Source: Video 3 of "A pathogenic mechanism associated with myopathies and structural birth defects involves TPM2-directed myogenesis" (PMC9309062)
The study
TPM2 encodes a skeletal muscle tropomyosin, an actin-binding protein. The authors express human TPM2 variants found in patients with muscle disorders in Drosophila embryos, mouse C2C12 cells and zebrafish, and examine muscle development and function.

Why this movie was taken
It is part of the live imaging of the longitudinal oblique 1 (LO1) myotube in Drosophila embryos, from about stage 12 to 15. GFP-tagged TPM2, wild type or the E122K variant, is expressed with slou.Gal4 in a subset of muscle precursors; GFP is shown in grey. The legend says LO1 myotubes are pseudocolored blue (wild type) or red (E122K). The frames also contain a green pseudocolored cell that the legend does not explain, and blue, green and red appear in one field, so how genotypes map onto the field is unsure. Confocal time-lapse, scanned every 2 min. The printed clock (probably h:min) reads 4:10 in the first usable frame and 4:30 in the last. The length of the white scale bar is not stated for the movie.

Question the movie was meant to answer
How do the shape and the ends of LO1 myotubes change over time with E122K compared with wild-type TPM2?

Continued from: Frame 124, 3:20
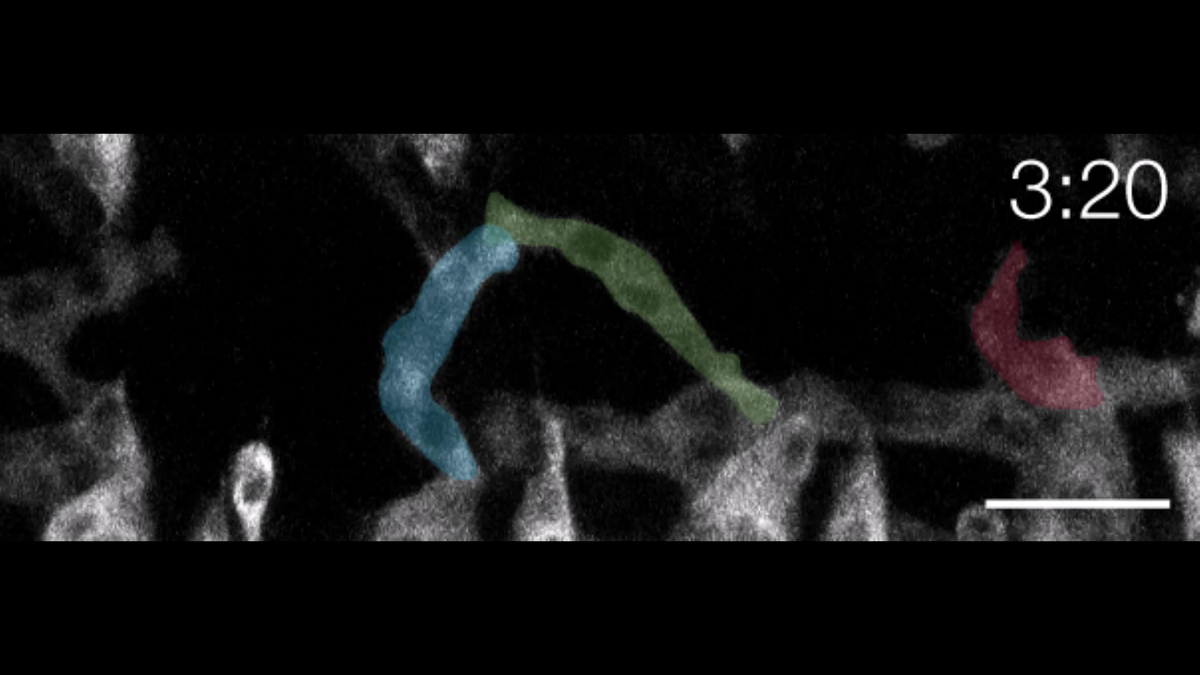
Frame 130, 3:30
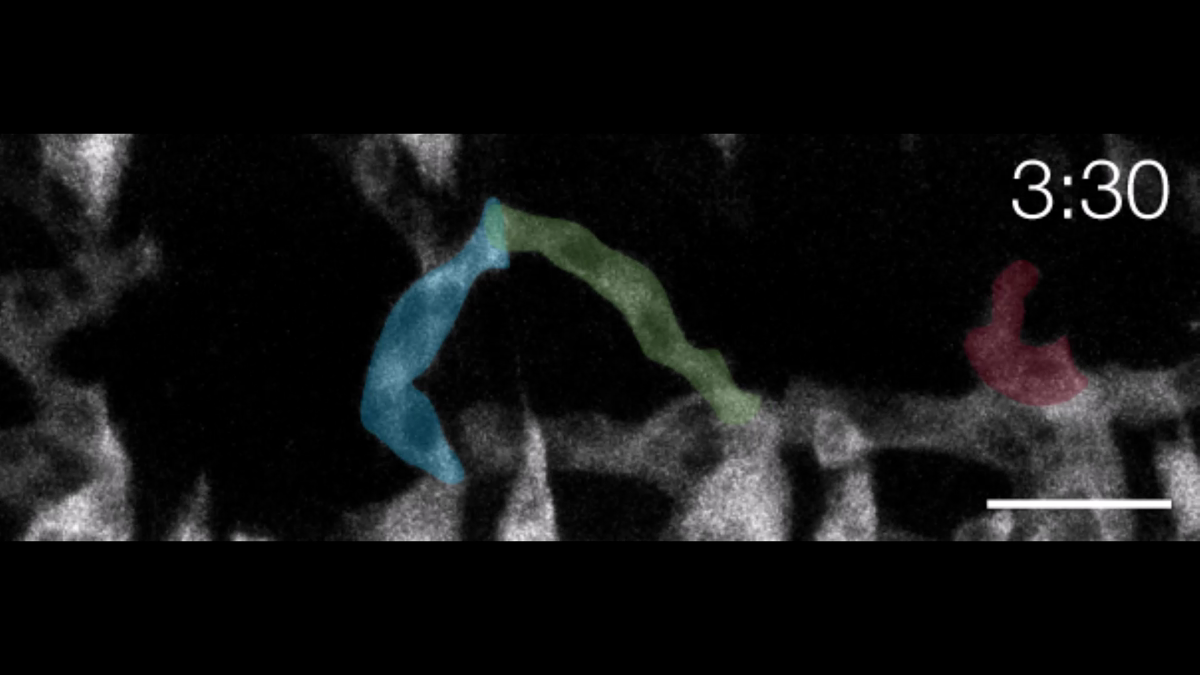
The first and middle myotubes hold their meeting point while their shafts and contents keep shifting, so end contact is now more stable than internal organization. The first cell's end is drawn as a neck and then a tip, but the two cells' signals merge there, so that detail can't be read as a change in contact. Its inner bend indents again between two GFP-TPM2-poor areas, probably nuclei on either side, and most of its apparent gain in length lies in that unresolved overlap.

In the middle cell, the nucleus-like oval that had approached mid-shaft moves back toward the far end by 3:25. The earlier steady one-way travel was therefore premature, unless a different nucleus has entered focus. A small round unmarked cell moves away from that end without fusing.

The third cell's process is now withdrawing: its tip sinks toward the neighbouring muscle between 3:25 and 3:30 while the body keeps a hook and side points. Its base seems to shrink and then broaden, but it overlies muscle that brightens at the same moment, so this is probably a redrawn boundary. The recurrent protrusion is being lost rather than built into an axis.

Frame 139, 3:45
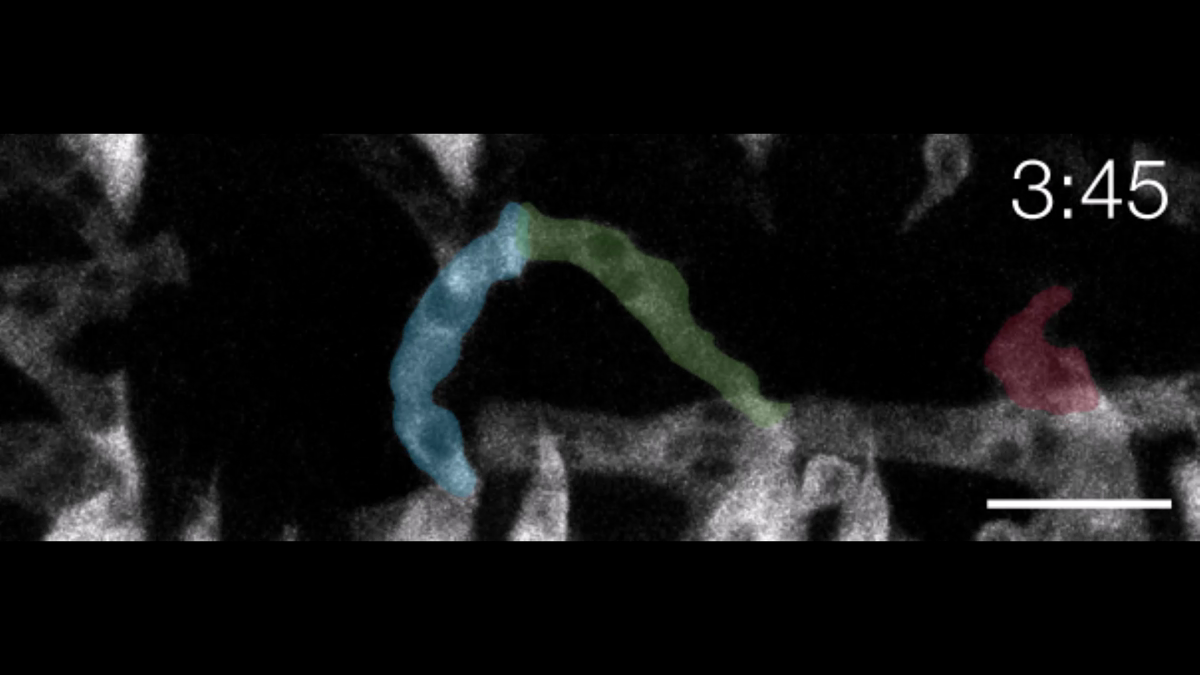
The first myotube is evening out its form, while both joined myotubes keep their meeting point as nearby tissue shifts in the same direction. The first cell briefly forms a corner on its outer bend at 3:35, then loses it by 3:40 and becomes a smoother tube of more even width. One nucleus-like area stays in the far arm and another lies nearer the meeting point, so the remaining inner indentation probably marks a narrower stretch between nuclei.

The middle cell's far end pulls back through 3:40 and re-extends by 3:45 without net growth, though signal from the muscle beneath blurs that tip. Two nucleus-like ovals now lie closer together toward the meeting point, perhaps because one moved.

The third cell keeps its hook, but the process tapers, bends and goes on withdrawing. By 3:45 it reaches less far above the neighbouring muscle than at any time since 3:00, so even this longer-lived protrusion has not become body elongation.

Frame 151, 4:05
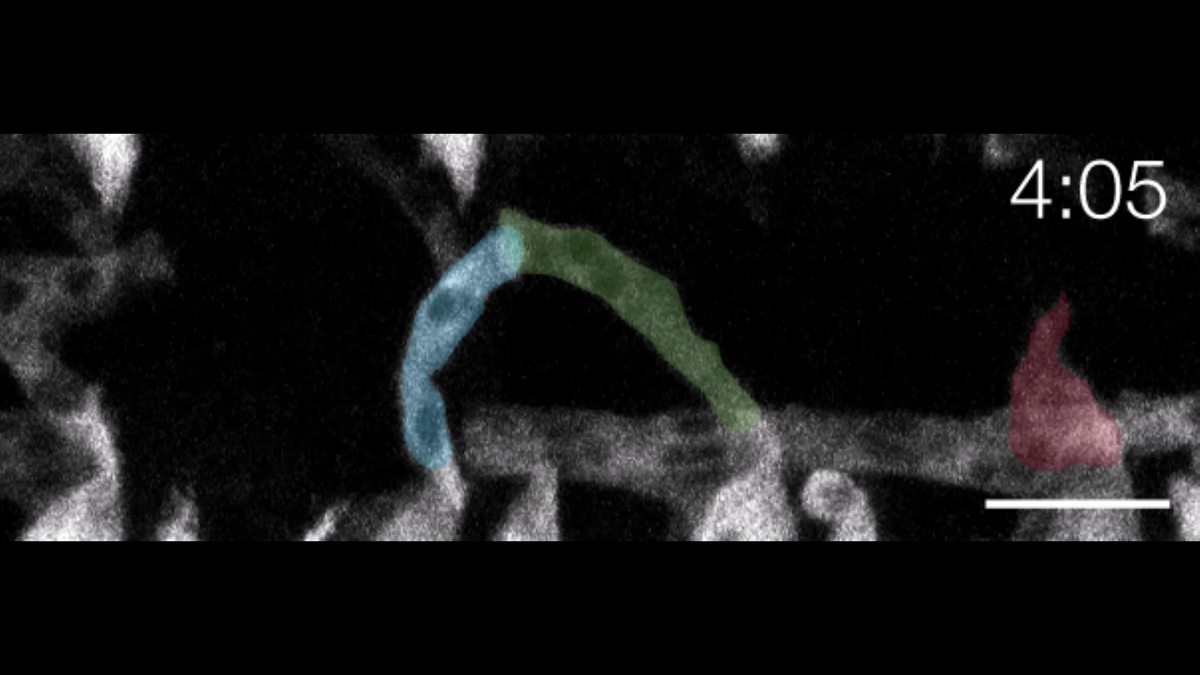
The joined myotubes are settling their ends, while the third cell changes its drawn shape without extending. Where the first two meet, the middle cell regains a pointed corner by 3:50 and keeps it, and signal from the two cells overlaps. Continued protrusion around a shared attachment site could explain this. The middle cell's far end loses its small foot by 3:50, tapers, then turns blunt from 4:00 as its shaft becomes smoother. This may mean exploration is giving way to adhesion, though the tip lies over other muscle.

The first cell keeps two nucleus-like areas with a narrowing between them. Its far tip seems to shorten at 4:00, but GFP-TPM2 signal continues past the outline, so true retraction is uncertain.

The third cell loses its hook by 3:50, and its outline then lengthens by about two fifths by 4:00 to form a broad base and tapered process. Nearly all of this is at the base, where it lies over similarly bright muscle and no edge is resolved, while the free tip does not advance at all. The apparent growth is therefore probably a redrawn boundary, and the cell still has not crossed its segment.

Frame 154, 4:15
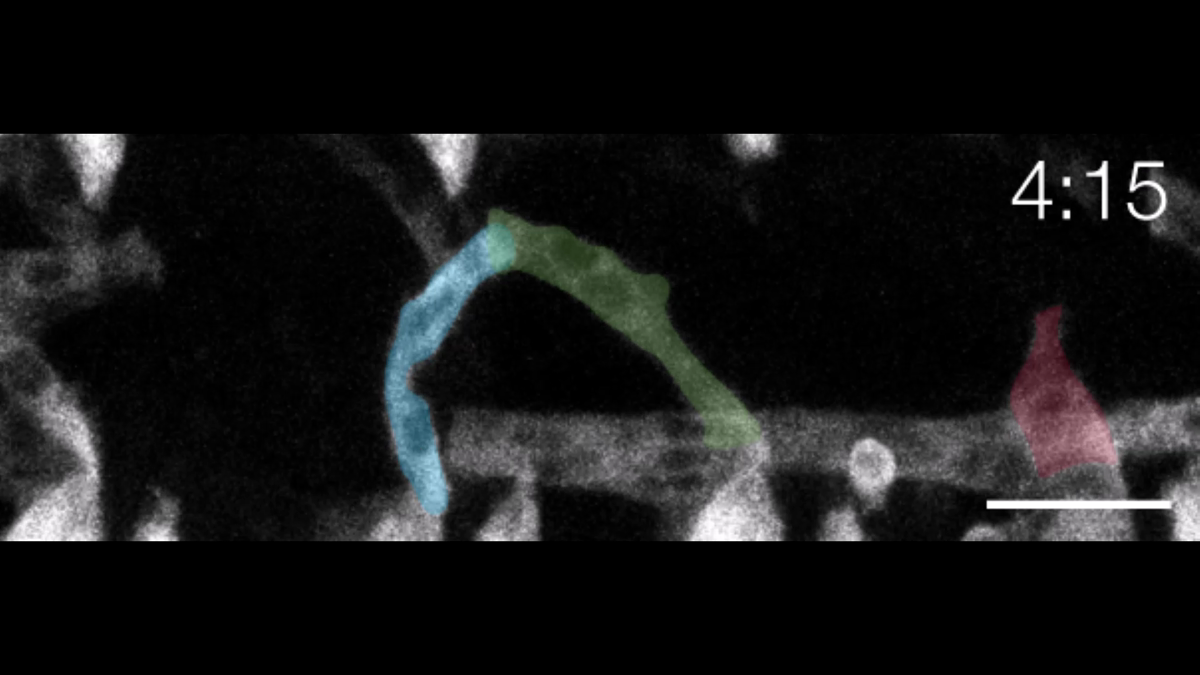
The first and middle cells mostly hold their length while their contents and edges keep shifting, and the third keeps sinking toward the muscle below it. The first cell's apparent far-end extension is largely a corrected outline: GFP-TPM2 signal already continued past the drawn tip at 4:05, so the shortening suggested at 4:00 was probably not retraction. Its inner indentation deepens between the two nucleus-like areas, and the one nearer the meeting point becomes longer and less distinct. That nucleus may be stretching or tilting out of focus as the shaft narrows.

The middle cell keeps its meeting point but bulges on its outer side near a nucleus-like area, while the shaft beyond thins and the far end spreads into a foot. Reading its smooth shaft and blunt tip as the end of exploration was therefore premature, although the foot could also be a broadening adhesion.

The third cell keeps one tapered process with a nucleus-like area at its root. The process gets slightly lower, and the loss of basal lobes lies over bright muscle, where the cell's edge can't be traced. The round unmarked cell moves away from the cells below without visibly fusing.

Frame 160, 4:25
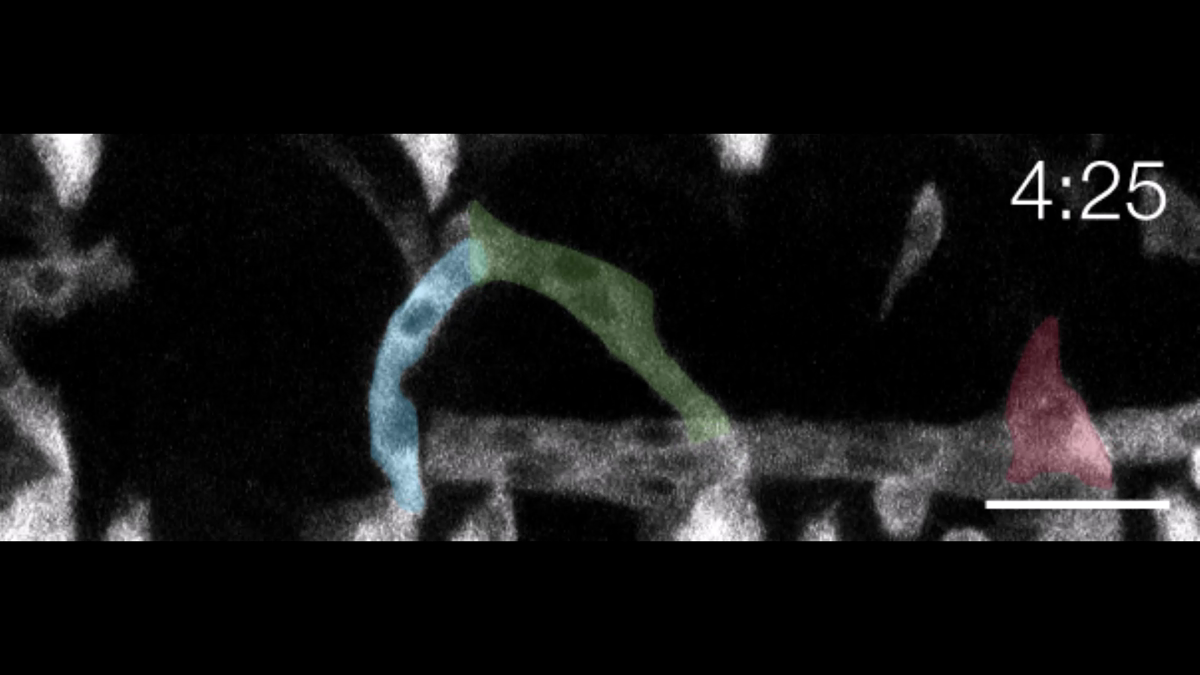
The two joined myotubes hold their lengths and shared meeting point while their contents move and the surrounding tissue drifts with them. In the first cell, the GFP-TPM2-poor area nearer the meeting point becomes a compact, sharp oval by 4:20 and stays so. Its blur at 4:15 was therefore probably a tilted or defocused nucleus, not a lasting stretch. The other nucleus-like area lies closer to the inner indentation by 4:25, while the far end narrows beyond it, perhaps because the nucleus moved.

The middle cell loses its far-end foot by 4:20, so that foot was more likely exploratory than a broadening adhesion. Its outer bulge spreads into a shoulder, consistent with cytoplasm redistributing around the nuclei.

The third cell still shows a single process that slowly loses height and gains no length; the side lobe drawn at its base at 4:20 can't be told from the bright muscle behind it. A free unmarked cell advances into the gap behind a thin process, touching neither neighbour.

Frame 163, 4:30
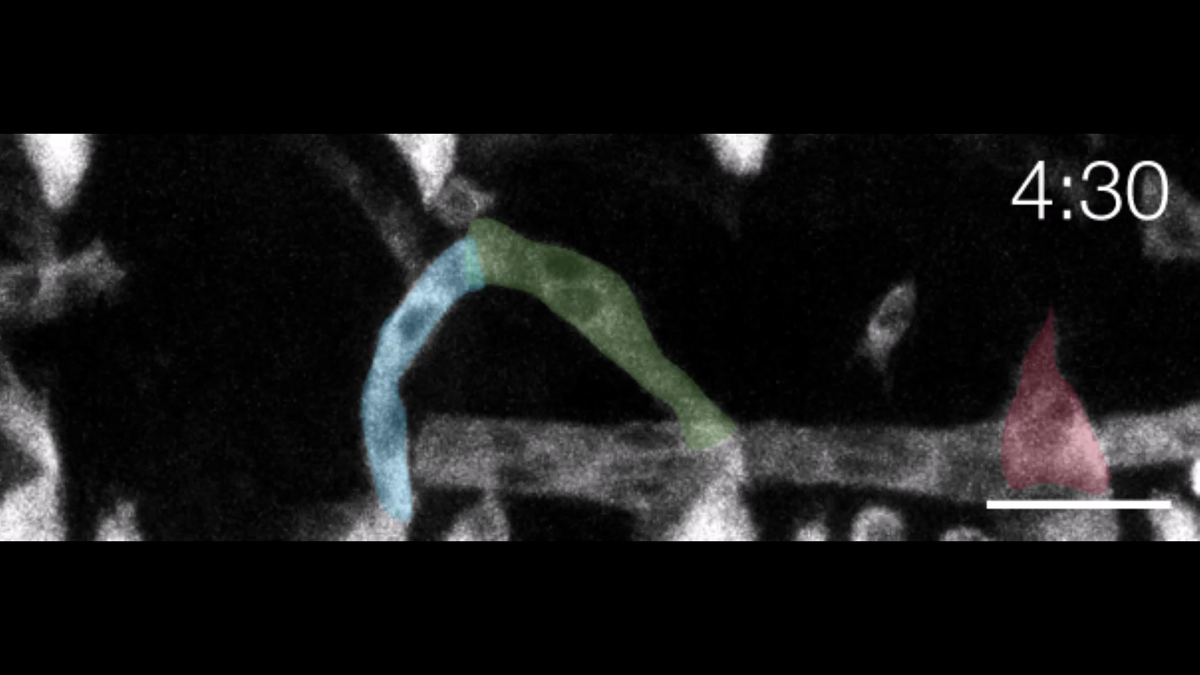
The two joined myotubes end the movie holding their length and meeting point, with smoother contours. The first cell's inner indentation largely fills out and its far tip rounds, as expected if cytoplasm is evening out around the nuclei. The middle cell's pointed corner goes blunt and its shoulder flattens, but its far end widens into a foot again, so that end still remodels. A small round GFP-TPM2 cell now sits beside the meeting point without visibly fusing, and the free cell in the gap shortens its long process to fine stubs.

The third cell's apex is now thin and faint, and it reaches no farther than at 4:25; its process has lost about a quarter of its height over the muscle since 3:05. Across the movie, the middle cell takes the normal LO1 course, the first is anchored or held at its neighbour's site, and the third never crosses its segment. The legend says that an E122K LO1 elongates toward an incorrect attachment site. The first cell fits that best, although it has the wild-type marking, and all three probably share one transgene, so markings alone cannot assign genotype here.

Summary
Each LO1 myotube must hold an axis, steer its dorsal tip to the front of its segment, anchor to a tendon cell and take in myoblasts. The three marked cells stand one muscle repeat apart and are probably LO1 in three neighbouring segments of one embryo. GFP-TPM2 fills the cytoplasm without visible striations, so they are still shaping themselves. The middle cell more than doubled in length by 0:35, toward the front of its segment, then grew slowly. The first cell pointed dorsal lobes the same way at 0:20 and 0:30 but withdrew them, and from 0:45 its dorsal end leaned backward. It bridged to the middle cell's front tip from about 2:10 and stayed there to 4:30. Two GFP-poor areas in each of these cells, weak from 0:50 and clear later, suggest that both became multinucleate, though no fusion was seen. The third cell kept protruding, raised a club-ended process by 2:55, then slowly withdrew it from about 3:05; its apparent lengthening at 4:00 was mostly outline.

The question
The movie answers partly. It shows three outcomes: a normal oblique course (middle), a tip sent to the neighbour's attachment site (first; 0:45, 2:10, 4:30) and failed elongation (third; 3:05 to 4:25). Two wild-type LO1s in the companion movies end oblique, like the middle cell. The legend says that an E122K LO1 elongates toward an incorrect site, which the first cell fits best, yet it carries the marking listed as wild type. One field with one muscle repeat suggests a single embryo and probably one transgene, so the markings can't be read as genotypes. If that transgene is E122K, the variant disturbs targeting and extension variably between segments. Dim early outlines, focus and segment identity limit this.

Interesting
1. The first cell starts protrusions on the correct side, loses them, and then commits to the wrong one. Actin there may fail to stabilize in response to a guidance cue; normal LO1 tips face such a choice point (PMC11417883). A backward branch is not itself abnormal, since one wild-type control kept one while its forward branch grew. The reversal is fairly certain, the cause is not. Image F-actin and tendon cells at 0:20 to 1:00 in many LO1s of each genotype.

2. The third cell's protrusions recur, once at the same corner (2:05 to 2:45), yet are withdrawn. Adhesion or guidance may fail rather than protrusion itself. A dim cell over it rounds up and leaves by 1:40 and may be a passing neighbour or a shed piece. I am fairly sure of the withdrawal, unsure of the cause. Track membrane and nuclei in three dimensions.

3. An unmarked muscle band appears from about 1:50 and is largely continuous behind the middle and third cells by 4:10, but stops at the first cell and is absent in front of it. The mistargeted cell may therefore sit at a change in segment pattern, which could contribute to its course. The gap is clear, its meaning unknown. Identify each segment and compare the same segments in wild type.

